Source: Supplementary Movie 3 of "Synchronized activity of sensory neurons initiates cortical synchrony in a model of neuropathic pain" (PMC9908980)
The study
The authors image calcium activity in sensory neurons of the dorsal root ganglion (DRG) and in neurons of the somatosensory cortex of awake mice, and ask how the two relate in a nerve-injury model of neuropathic pain. They also apply drugs in uninjured mice to alter DRG activity.

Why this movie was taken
It belongs to a set of DRG recordings in uninjured mice: awake rest (Movie 2), BzATP (this one, labelled in the frame) and ATP applied to the sciatic nerve (Movie 4). BzATP, which acts on P2X7 receptors of satellite glial cells, was put directly on the exposed part of the DRG (0.5 mM in the methods). Thy1-GCaMP6s mice express the calcium sensor in a subset of DRG sensory neurons; the image is greyscale, brighter when calcium rises. Two-photon imaging of the left lumbar 4 DRG, one panel. The printed clock runs from 00:00 to 02:31, read as min:s (about 2.5 min, 200 frames, about 0.76 s apart). Scale bar 50 µm. It is not stated when BzATP was added relative to the first frame.

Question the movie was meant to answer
How does calcium in individual DRG neurons behave over time with BzATP on the ganglion, and how does the timing compare between cells?

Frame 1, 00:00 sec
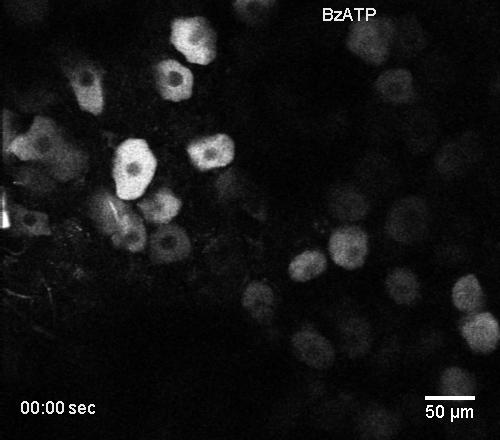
The dorsal root ganglion houses the cell bodies of sensory neurons, each with one stem axon that splits toward the periphery and the spinal cord. Spikes normally travel from skin or muscle past the soma, and can invade it and open calcium channels. DRG somata make almost no synapses with each other; each is wrapped by satellite glia, so neighbours influence one another mainly through ATP, potassium and gap junctions. BzATP probes this glial route: P2X7 activation is known to raise glial calcium and release transmitters, which could excite or restrain the wrapped neuron. BzATP could also act directly on neuronal P2X receptors, and the glia carry no sensor here, so only the neurons' response can be read.

At this moment a scattered subset of somata, roughly 30 to 60 µm long, reports very unequal GCaMP6s signal. One large neuron and a few near it are brightest, while many others are dim. Several show a dark nucleus within bright cytoplasm, the usual sign of a healthy cell with the sensor kept out of the nucleus. One frame cannot separate high calcium from strong expression or better focus, and BzATP may already be acting, so this is a starting reference, not a proven baseline.

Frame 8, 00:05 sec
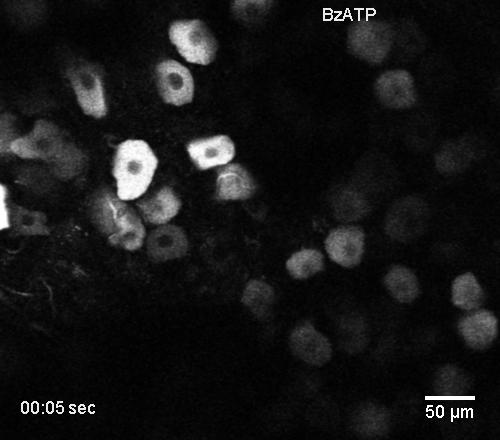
A few neurons raise their calcium one after another while most of their neighbours change much less, so the ganglion is not responding as a single unit. The large neuron, already the brightest, climbs further by about 3 s, and a dim neuron about 270 µm away gains roughly half again by 4 to 5 s. The rectangular soma dips slightly, then climbs by about 60% from about 3 to 5 s. A round soma touching it, barely visible before, starts to brighten at 4 to 5 s and is about three times brighter by 5 s, with a curved process over it.

GCaMP6s sums calcium over successive spikes, so a ramp lasting seconds probably reflects repeated firing or sustained calcium entry or release, not one spike. The near-joint rise of the touching pair would fit local ATP or glial coupling, but one pairing could be chance. Some cell outlines also change at 5 s, so movement may exaggerate the round soma's brightness. The rectangular soma's steady climb before that shift is better evidence for calcium. In the same field at rest (Supplementary Movie 2) this pair stays flat, so the drug is a candidate cause, but the animal is also stiller there.

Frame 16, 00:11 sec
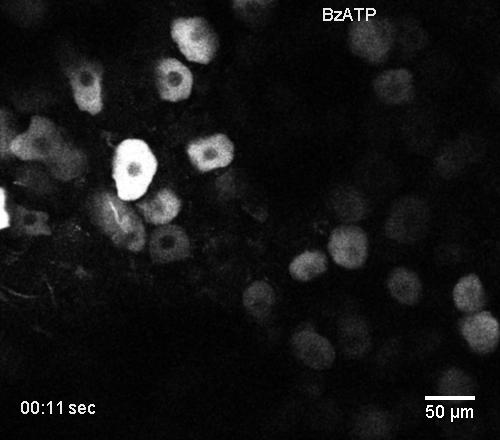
Calcium peaks in several separate neurons at different moments, so this is broader activity than in the first seconds but not one wave. The rectangular soma falls back slightly after 5 s, peaks again at about 9 s and then loses about a quarter of its signal by 11 s, as calcium is pumped out and buffered faster than it enters. The large neuron climbs on: its cytoplasm is almost wholly at the display limit at 9 to 10 s and just begins to ease by 11 s. A dim neuron far across the ganglion roughly doubles and peaks at about 9 s, with a bright soma on the other side of the large neuron.

The round soma touching the rectangular one fades from its 5 s peak over about 3 s. That smooth decay, with a time constant near 1 s while neighbouring nuclei stay sharp, fits calcium clearance, even though torn cell edges at 6 s show some movement. The pair therefore rose together, but only the rectangular soma loaded again.

A new player also fires: the smallest soma in view, a ring only about 15 µm long, triples at about 7 s and clears within 3 s. Its size suggests a small-diameter afferent. The staggered peaks argue against a ganglion-wide wave.

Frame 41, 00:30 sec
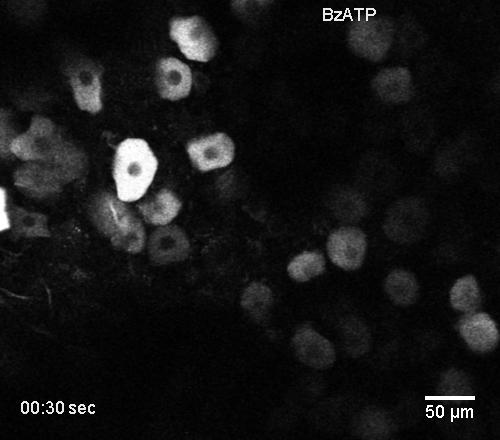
Three dim neurons take up calcium within the same frame at about 17 s: the soma below the irregular cluster rises nearly threefold, a ring-shaped soma on the other side of the large neuron about doubles, and so does a teardrop-shaped soma beside the rectangular one. The first two are about 200 µm apart. All three then decay over about 3 s while nearby nuclei barely change, which suits brief spike bursts followed by calcium extrusion and buffering. The teardrop-shaped neuron is narrower and sits to one side of the round soma that lit at 5 s, so two overlapping neurons lie here.

The group does not stay together. The teardrop-shaped cell fires alone at about 21 s, the cluster soma alone of the three at about 26 s, with a weak rise in the smallest soma, and it is brightening again at 30 s. One shared onset would fit a common sensory input or local ATP, but is weak evidence for coupling through glia.

The large neuron drops off the display limit by about 16 s and part of its cytoplasm returns to it only near 30 s, so its calcium is moving. The rectangular soma also gives short rises at about 20 and 26 s.

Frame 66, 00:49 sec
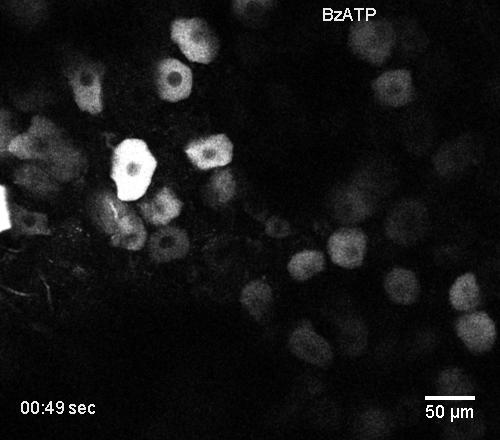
The large neuron unloads and reloads its calcium, so its signal is not fixed by strong sensor expression alone. Its cytoplasm is almost wholly at the display limit at 36 to 37 s, drops well below it by 42 to 45 s and is back at 46 s, with the nucleus sharp throughout. Extrusion outpacing entry, then a new spike burst or calcium release, would explain this.

The reload comes in a single frame, and a dim neuron about 270 µm away more than doubles in that same frame. A small ring-shaped soma about 25 µm across triples with them. The smallest soma had begun a transient one frame earlier and is already empty, although it usually takes about 3 s to clear. That cut-off suggests that some recording may be missing at 46 s. The three rises may therefore not be truly simultaneous, and a common input or a glial wave should not be read from them. The distant neuron then decays over a few seconds, as calcium clearance should.

The cluster soma gives one more brief transient at about 31 s and another at 47 to 48 s. The teardrop-shaped soma rises with that second one, and the ring-shaped neuron slightly, as tissue outlines shift. By 49 s the cluster soma is mostly cleared.

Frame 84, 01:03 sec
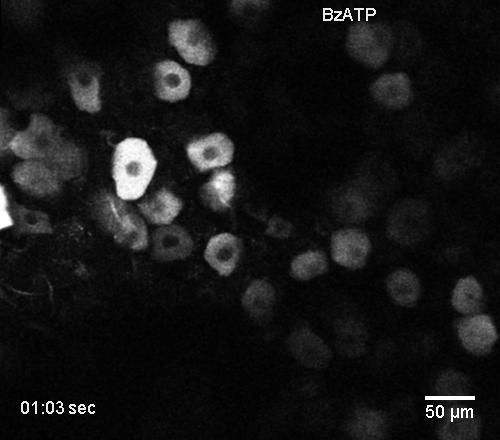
A neuron that was effectively silent loads with calcium in under a second: between 1:02 and 1:03 the ring-shaped soma, about 35 µm across, goes from invisible to a bright ring around a dark nucleus. Bringing a cell this size from out of view to its nuclear mid-plane would need a large focal shift, yet nearby nuclei stay sharp, so a spike burst or purinergic calcium entry fits better. The cluster soma more than doubles in the same frame and the teardrop-shaped soma jumps too. The same three cells rose together at 17 s and more weakly at 47 to 48 s, so shared input or coupling gains support. Outlines also shift at 1:03, so movement of the animal could be that input.

Before this, the teardrop-shaped soma has become restless, rising and falling every few seconds since about 48 s. The cluster soma gave one small transient at about 57 s, just after the smallest soma fired.

The neuron about 270 µm from the large one does not simply keep fading: it takes up calcium again, peaking at about 1:00. The large neuron holds near the display limit until about 56 s and then eases. In the same field at rest (Supplementary Movie 2) these three cells are silent for 2.5 min.

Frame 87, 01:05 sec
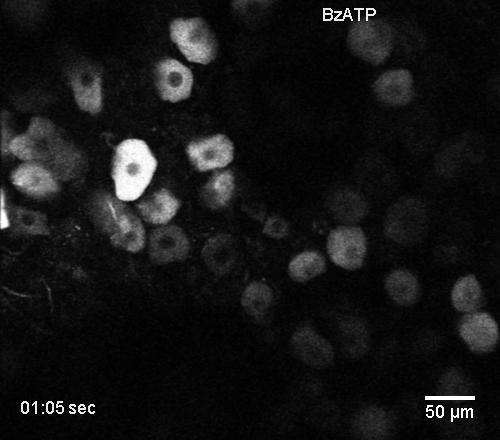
The neuron that had just loaded with calcium now clears it quickly. The ring-shaped soma dims modestly at first, then drops steeply by 1:04 and is nearly dark at 1:05. A faint ring around its nucleus remains, so the cell is still in the imaging plane and the fading is mainly calcium extrusion and buffering. Its decay has a time constant of about 1 s, plausible for GCaMP6s once entry stops, and favours a brief spike burst over prolonged purinergic entry.

The cluster soma started in the same frame but follows another course. It keeps rising for one frame, falls sharply at 1:04 and jumps up again at 1:05, which looks like two bursts in quick succession. A shared trigger with different burst patterns in each cell fits this better than tight coupling.

The teardrop-shaped soma also falls and then recovers slightly at 1:05, in step with the cluster soma, while its neighbour keeps a sharp nucleus, so calcium probably explains most of its change. The process below it, likely its stem axon, dims with it. The large neuron is below its earlier plateau, and most others hold steady.

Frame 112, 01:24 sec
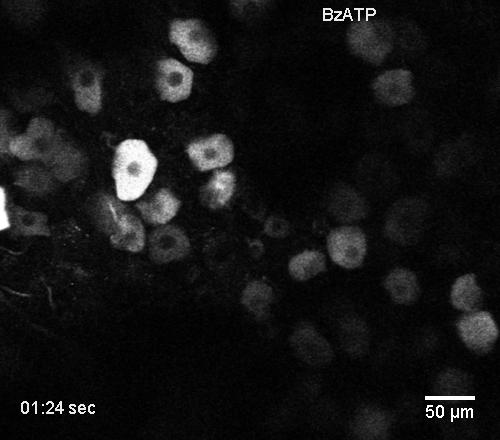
The cluster soma and the ring-shaped neuron fire together once more, after near-complete recovery. The cluster soma has fallen to a faint outline by 1:08 and stays low through 1:14. The ring-shaped cell stirs first, with a small rise at about 1:13. At 1:15 both jump in the same frame, the cluster soma more than sixfold to the display limit. The ring-shaped cell is empty again by 1:18, while the cluster soma stays near the limit to about 1:20, falls by 1:21 and is dark at 1:24. The adjoining cluster and the large neuron keep their shapes, so this is calcium, not focus.

Both cells empty at a similar rate once they start, so the difference is how long entry lasts: a short burst in one, several seconds of firing or sustained entry in the other. A shared trigger with different responses fits well.

The teardrop-shaped soma is on its own schedule: it rises and falls several times, peaks near 1:17, empties by 1:23 and starts loading again at 1:24. The smallest soma fires separately at about 1:16 and 1:23. The large neuron fluctuates near the display limit and most others hold steady.

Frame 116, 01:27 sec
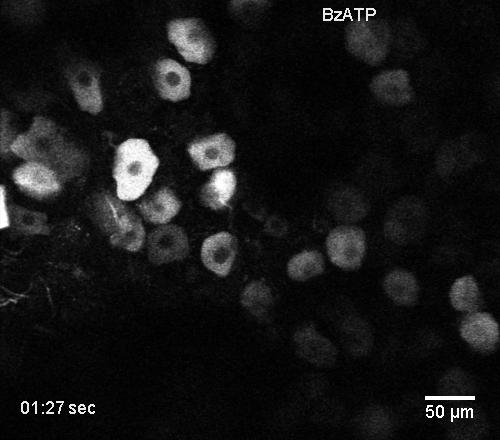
The ring-shaped neuron starts loading calcium about 2 s before the cluster soma, and then all three active neurons jump together. The ring-shaped cell shows as a ring by 1:25, dips, recovers slightly and more than doubles at 1:27, which fits separate spike bursts adding up. The cluster soma stays dim through 1:26, then rises nearly fivefold within that same frame, faster than gradual accumulation and more like a dense burst. The teardrop-shaped soma, already raised since 1:24, brightens sharply in this frame too, and the process at its lower pole, likely its stem axon, becomes visible. A lone early burst followed by a joint jump was also seen around 1:13 to 1:15.

Outlines shift at 1:27, as they did at 1:03. A change of focus may exaggerate the jump, but two of the cells were rising before it. Body movement might both shift the tissue and fire afferents from the limb; local ATP or glial release remains possible, since BzATP is known to make DRG glia and neurons active in mice (PMC9330736). Most neurons, including the large one, do not join, so BzATP has not recruited the ganglion as a whole.

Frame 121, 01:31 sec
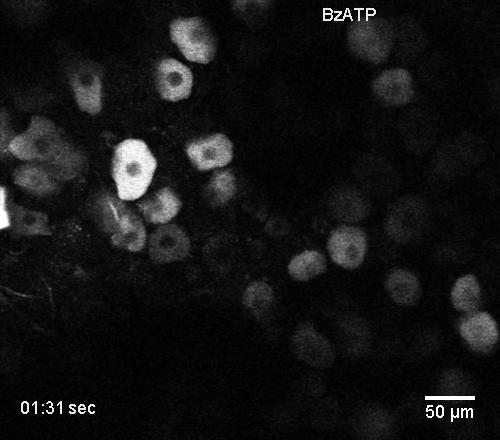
The three active neurons now clear their calcium, each on its own schedule. The ring-shaped neuron empties first: it eases at 1:28, falls steeply within the next frame and is almost invisible by 1:30. The cluster soma rises for one more frame, holds most of its calcium to about 1:29, then declines to a dim but recognisable cell by 1:31. Once each fall begins, the two cells empty at nearly the same rate, with time constants of about 1.1 and 1.3 s. Their staggered order therefore reflects how long firing or calcium entry lasts more than how fast each cell pumps calcium out. The ring-shaped cell also cleared first after 1:03 and after 1:15, so a shared trigger with cell-specific burst lengths is plausible.

The teardrop-shaped soma fades progressively from 1:28 while its neighbour's nucleus stays sharp, so calcium clearance is the better reading. Its stem process dims with it.

The large neuron stays very bright and most others hold steady, so activity remains sparse, with no evidence within these seconds tying its timing to BzATP.

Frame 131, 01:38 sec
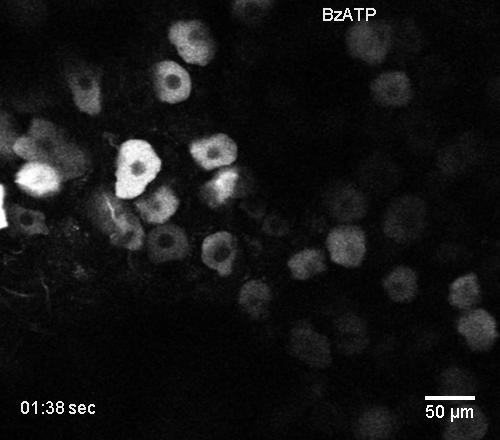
The same three neurons load with calcium again, about 11 s after their last joint jump, so the ganglion now shows a recurring local pattern. The cluster soma and the teardrop-shaped one first finish clearing, both almost dark by 1:33. The teardrop-shaped cell then climbs from 1:34 to 1:37. The ring-shaped neuron gives a separate burst at about 1:36 and has nearly emptied before it jumps again at 1:38. The cluster soma stays dark until then and rises more than sixfold in that same frame, probably on a dense spike burst. An early lone burst followed by a joint jump also came before 1:15 and 1:27.

Outlines distort at 1:38, but the cells had been active before that, so refocusing cannot explain the sequence. A shared drive, such as limb movement exciting several afferents or local ATP release, with each cell responding at its own threshold, would fit.

Two other neurons act alone. A large dim soma across the ganglion brightens by about half at 1:35 and recovers in 3 s, and the smallest soma fires at 1:37. The large neuron dims a little. Recruitment remains selective and BzATP's role unproven.

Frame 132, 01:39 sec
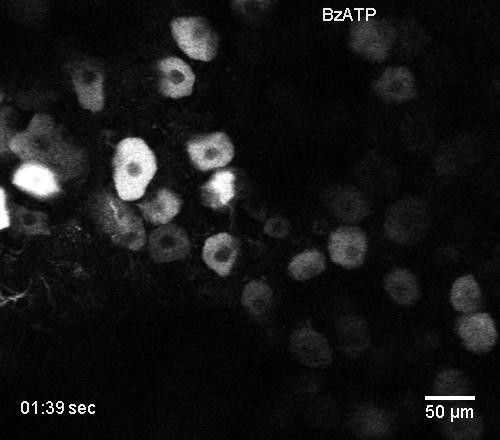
All three recruited neurons are still gaining calcium, so their bursts or calcium entry outlast the first jump. The cluster soma goes from a bright centre with a paler rim to almost uniformly at the display limit, the teardrop-shaped soma brightens by more than a third, and the ring-shaped neuron by about half. None of them has reached its peak within one frame.

The small ring-shaped soma rises in the same second, and so may belong to the recruited group. A pale rim beside the teardrop-shaped cell suggests that the round soma overlapping it is weakly active as well. The fine fibres beyond the cluster, probably axons, also become clearer, which could be calcium or a change of focus.

The tissue is moving as this happens: several somata, including the large neuron, change outline and shift by differing amounts. Large displacements also came with the joint jumps at 1:03 and 1:27. That repeated match fits afferents driven by the animal's own movement, but a mouse that feels something from the ganglion might move because of it, and local purinergic drive would also fit. The large neuron shows no clear calcium change, and most others stay steady.

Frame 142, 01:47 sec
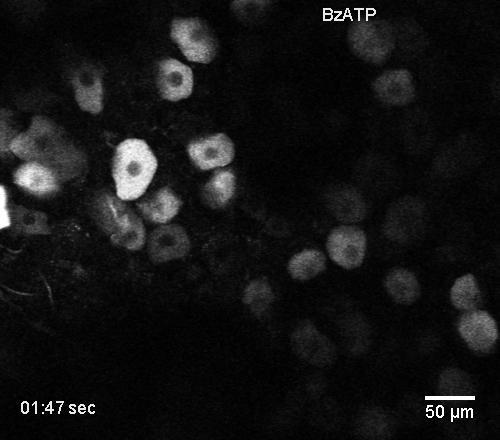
The three recruited neurons clear their calcium in a staggered order, and for the fourth time the ring-shaped cell empties first. It drops to half by 1:41 and is only a faint ring by 1:43, much as it did after 1:03, 1:15 and 1:27. The cluster soma stays near the display limit to about 1:44, then dims from the rim inward, with a bright core still left at 1:47. The teardrop-shaped soma peaks at about 1:41 and declines steadily from 1:42, still raised at the end. The small ring-shaped soma, which rose with them, fades more slowly, with a time constant of about 6 s; such a smooth decline is more like calcium clearance than lost focus.

The repeated order suggests a stable difference between the cells, most simply how long each keeps firing, because the ring-shaped cell's own decay rate has been the same each time. The cluster soma clears more slowly than after 1:27, which fits a larger load or longer firing, though saturation hides when its decline began. The rectangular neuron keeps a sharp nucleus, and the large one is only slightly dimmer. A shared trigger remains plausible, but these decays cannot separate BzATP from movement-driven input.

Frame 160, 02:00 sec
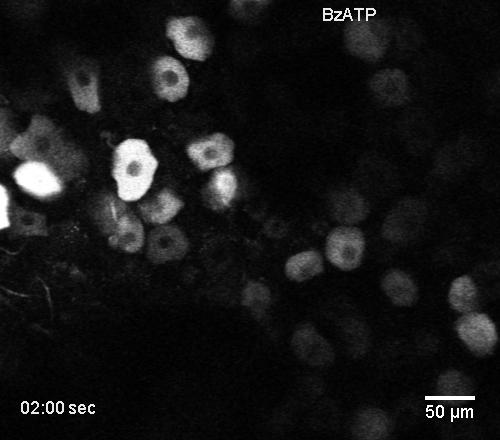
Two of the three recruited neurons reload before they have finished clearing, empty, and then load again together. At about 1:48 the cluster soma climbs back to the display limit and the teardrop-shaped soma gains more than half, a substantial new burst rather than a few extra spikes. Both fall to faint outlines by 1:54 and stay low through 1:58. Then, within two frames around 1:59, the cluster soma goes from dark to uniformly at the display limit and the teardrop-shaped soma triples. The round soma overlapping it and the small ring-shaped soma also brighten, while the ring-shaped neuron of the earlier trio does not join. The set of recruited cells is therefore variable.

The cluster soma's main loadings have come every 9 to 12 s since 1:03. This near-regular spacing could come from repeated movement or a slow intrinsic burst rhythm. Outlines shift again at 2:00, fitting movement-driven afferent firing, though local purinergic drive remains possible.

The smallest soma fires by itself at about 1:53. The rectangular neuron rises modestly from 1:53 to 1:56 while the somata touching it are dark, then eases, which weakens the case for simple coupling through contact or shared glia.

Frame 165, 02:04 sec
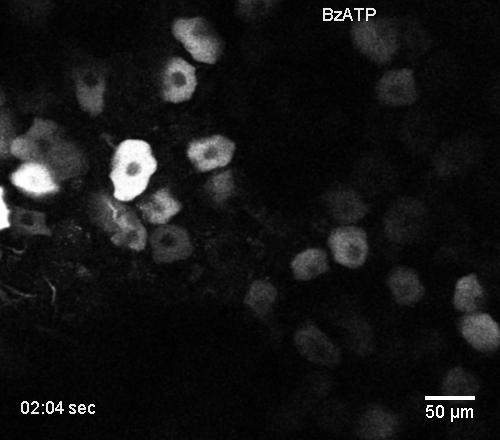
The two neurons that loaded together now separate as they clear: the soma beside the rectangular neuron empties first, while the cluster soma holds its calcium. The first fades slightly by 2:02, then more steeply to a dim, blurred cell by 2:04. The cluster soma stays at the display limit until about 2:02 to 2:03, then begins to pale at its rim, with much of its body still near the limit. A shorter spike burst, smaller calcium load or stronger extrusion in the first cell would explain this, although saturation may hide an earlier decline in the second.

After 1:39 these two started dimming at about the same time, so clearance order is less fixed than I suggested. The ring-shaped neuron never joins, confirming that this episode recruits only part of the trio.

Outlines shift again at 2:04, but the first soma was already fading while the neighbouring nucleus stayed visible, favouring calcium clearance over lost focus. The large neuron and most others hold steady, and BzATP's role remains unproven.

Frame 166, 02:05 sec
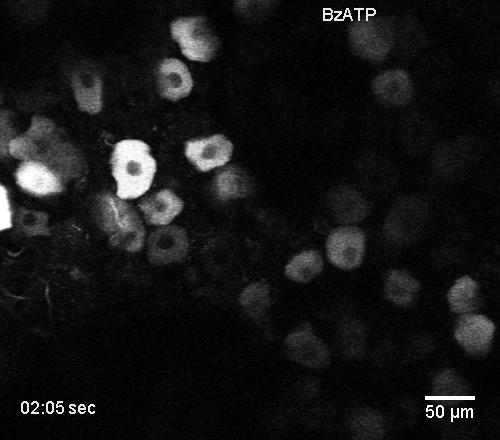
The ganglion is displaced within the animal, and one neuron probably takes up calcium as it moves. Beside the rectangular neuron the signal returns over a broader, rounder outline than the teardrop-shaped cell that has just emptied, and the part lying outside that cell more than doubles. This is the shape and place of the round soma that lit at 5 s, so it is probably that overlapping neuron firing, not a second burst in the teardrop-shaped one. The rectangular neuron rises a little too, as it did then.

Somata shift by different amounts, and the rectangular neuron and its neighbour even separate in opposite directions. Because the image is scanned line by line, this suggests movement during the scan, probably from breathing or the awake animal's posture. Movement at the moment of the rise means some of the brightening may be focus.

The cluster soma still holds its calcium near the display limit, and its rim is no paler than a second ago; continued firing or slow clearance could sustain the load. Nuclei sharpen in two somata beside the large neuron, which fits a slightly new focal plane. The ring-shaped neuron remains silent, and nothing here implicates BzATP.

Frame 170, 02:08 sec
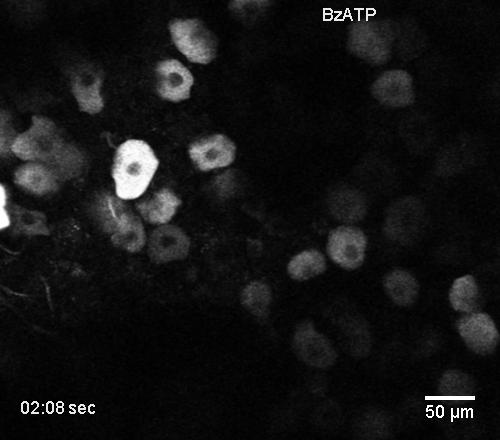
The cluster soma finally clears the calcium it took on around 2:00. It leaves the display limit by 2:06, rim first, then falls steadily to a moderately bright cell at 2:08. The adjoining cluster and the large neuron stay similarly bright, so calcium extrusion and buffering explain this better than lost focus. Its roughly 6 s near the limit followed by a fall over about 3 s fits firing or calcium entry that outlasted the first burst, then stopped; saturation still hides exactly when.

The round soma beside the rectangular neuron decays over about 2 s from its rise at 2:05. That smooth course after the tissue has settled supports a real, small transient, and the teardrop-shaped cell overlapping it shows no new rise.

The smallest soma, about 15 µm, fires at about 2:06 and is already fading by 2:08. It more than doubles within one frame and clears like its earlier transients, with no tissue shift, so this is calcium, and it comes while the cluster soma is emptying, a further sign of separate timing. The larger ring-shaped neuron stays silent, and recovery without wider recruitment does not show what BzATP contributes.

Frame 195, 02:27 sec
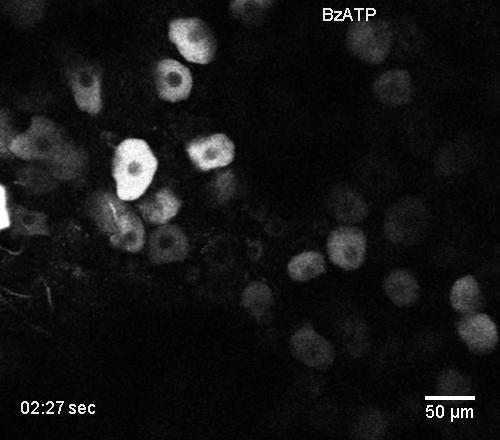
The cluster soma finishes clearing its calcium by about 2:12 and then rests, so the drive that repeatedly loaded it has paused or no longer brings it to firing. Its 9 to 12 s spacing has been broken. The teardrop-shaped soma is still active: it is low through 2:14, more than doubles in one frame at about 2:17, is dim by 2:21, raised again at 2:25 and fading at 2:27. It now flares without the cluster soma, so the shared pattern was only intermittent. Separate afferents with overlapping inputs fit this better than obligatory glial coupling. The round soma overlapping it adds a small separate rise at about 2:20.

The small ring-shaped soma jumps in the same frame as the teardrop-shaped cell at 2:17 and decays over several seconds while nearby nuclei stay sharp. They also rose together at 1:48 and 1:59, so these two neurons about 65 µm apart seem to share a drive. The smallest soma begins a new transient at 2:27.

The rectangular neuron ends moderately brighter than at 2:08, perhaps from low-rate firing. The large neuron surges at about 2:09, dips by 2:17 and partly recovers. A neuron far across the ganglion dims gradually. Activity has neither spread nor synchronised with BzATP on the ganglion.

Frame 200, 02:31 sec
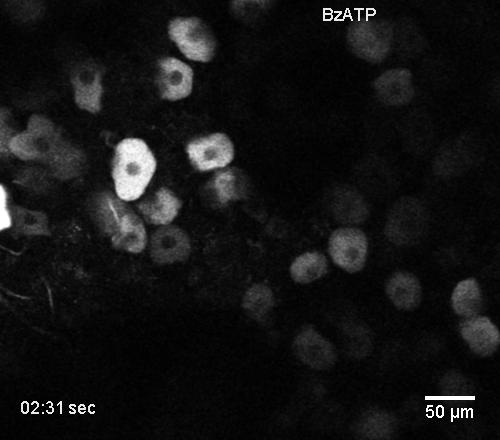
The teardrop-shaped soma empties, and the round soma overlapping it lights up in the last frame, still without the cluster soma. The teardrop-shaped cell fades from 2:27 to a barely visible blur by 2:30, as expected when calcium entry stops and extrusion catches up. At 2:31 the signal returns in the broad outline of the round neuron, including the part that the other cell does not cover, and the rectangular neuron touching it rises modestly too. These two also rose together at 5 s and at 2:05, so local coupling or a shared input is plausible for this pair. Several somata change outline in that frame, so refocusing may add to the jump.

The smallest soma peaks at 2:28 and is nearly clear by 2:31, again apart from its neighbours. The cluster soma stays faint, the large neuron stays bright but mostly below the display limit, and most others hold steady.

The recording ends with intermittent activity in a handful of neurons, often overlapping but never ganglion-wide. The same field at rest (Supplementary Movie 2) shows the cluster, ring-shaped, round and teardrop-shaped cells silent, which favours a BzATP effect. The mouse is also stiller there, so movement-driven firing is not excluded.

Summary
DRG neurons carry spikes from the body to the spinal cord, and spikes that invade the soma let calcium in, which GCaMP6s reports. Satellite glia wrap each soma and could influence it when BzATP acts on their P2X7 receptors. Most labelled neurons varied only modestly for 2.5 minutes. In the first 10 s several peaked one after another, the large neuron and a distant cell at 9 to 10 s. The large neuron then rose and fell repeatedly. The cluster soma, the ring-shaped cell and a teardrop-shaped soma beside the rectangular one rose together at 17 s, 1:03, 1:27 and 1:38; the first two also jumped together at 1:15. The cluster soma loaded every 9 to 12 s from 1:03 to 1:59, then rested. The teardrop-shaped cell carried on, and a round soma overlapping it flared separately. The smallest soma, about 15 µm, fired about ten times on its own schedule. Falls over seconds fit calcium extrusion and buffering once entry stopped. Several cells step within one frame at 46 s, where some recording may be missing.

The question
With BzATP on the ganglion, calcium behaved cell by cell: a handful of neurons gave repeated transients and most changed little. Timing was partly shared but never ganglion-wide. At 1:03, 1:15, 1:27 and 1:38 the ring-shaped cell and cluster soma jumped within one frame, yet the first had emptied 3 to 5 s later while the second was still loaded. At 1:59 the ring-shaped cell stayed silent, at 2:17 so did the cluster soma, and the smallest soma mostly fired apart. Whether BzATP caused this is only partly answered. In the same field at rest (Supplementary Movie 2) these neurons were silent except the smallest, which fired about twice as often. That favours a drug effect, and in anaesthetised mice BzATP activates glia and neurons in a P2X7-dependent way (PMC9330736). But the tissue moved much more here than at rest, the cluster soma's onsets coincided with movement, and the application time is unknown.

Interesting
First, the ring-shaped cell and cluster soma, about 200 µm apart, repeatedly jumped within one frame while most neurons between them did not. They may be afferents sharing movement-related input, though local purinergic drive could contribute. I am confident of the overlap, unsure of the cause. Record limb movement and muscle activity, then block sciatic conduction or P2X7 separately.

Second, the ring-shaped cell cleared first in all four strong shared episodes, with a decay near 1 s each time. The cluster soma cleared almost as fast after short transients, but more slowly after its longest loads. Burst length probably differs more than calcium extrusion. I am fairly sure of the order, less of the cause because of saturation. Evoke matched spike trains and image at lower gain.

Third, the smallest soma fires with or without BzATP, so not all activity here needs the drug. It may be a small-diameter afferent with ongoing input or intrinsic firing; its identity is a guess. Block conduction in the sciatic nerve during rest imaging, then stain for nociceptor and C-fibre markers.

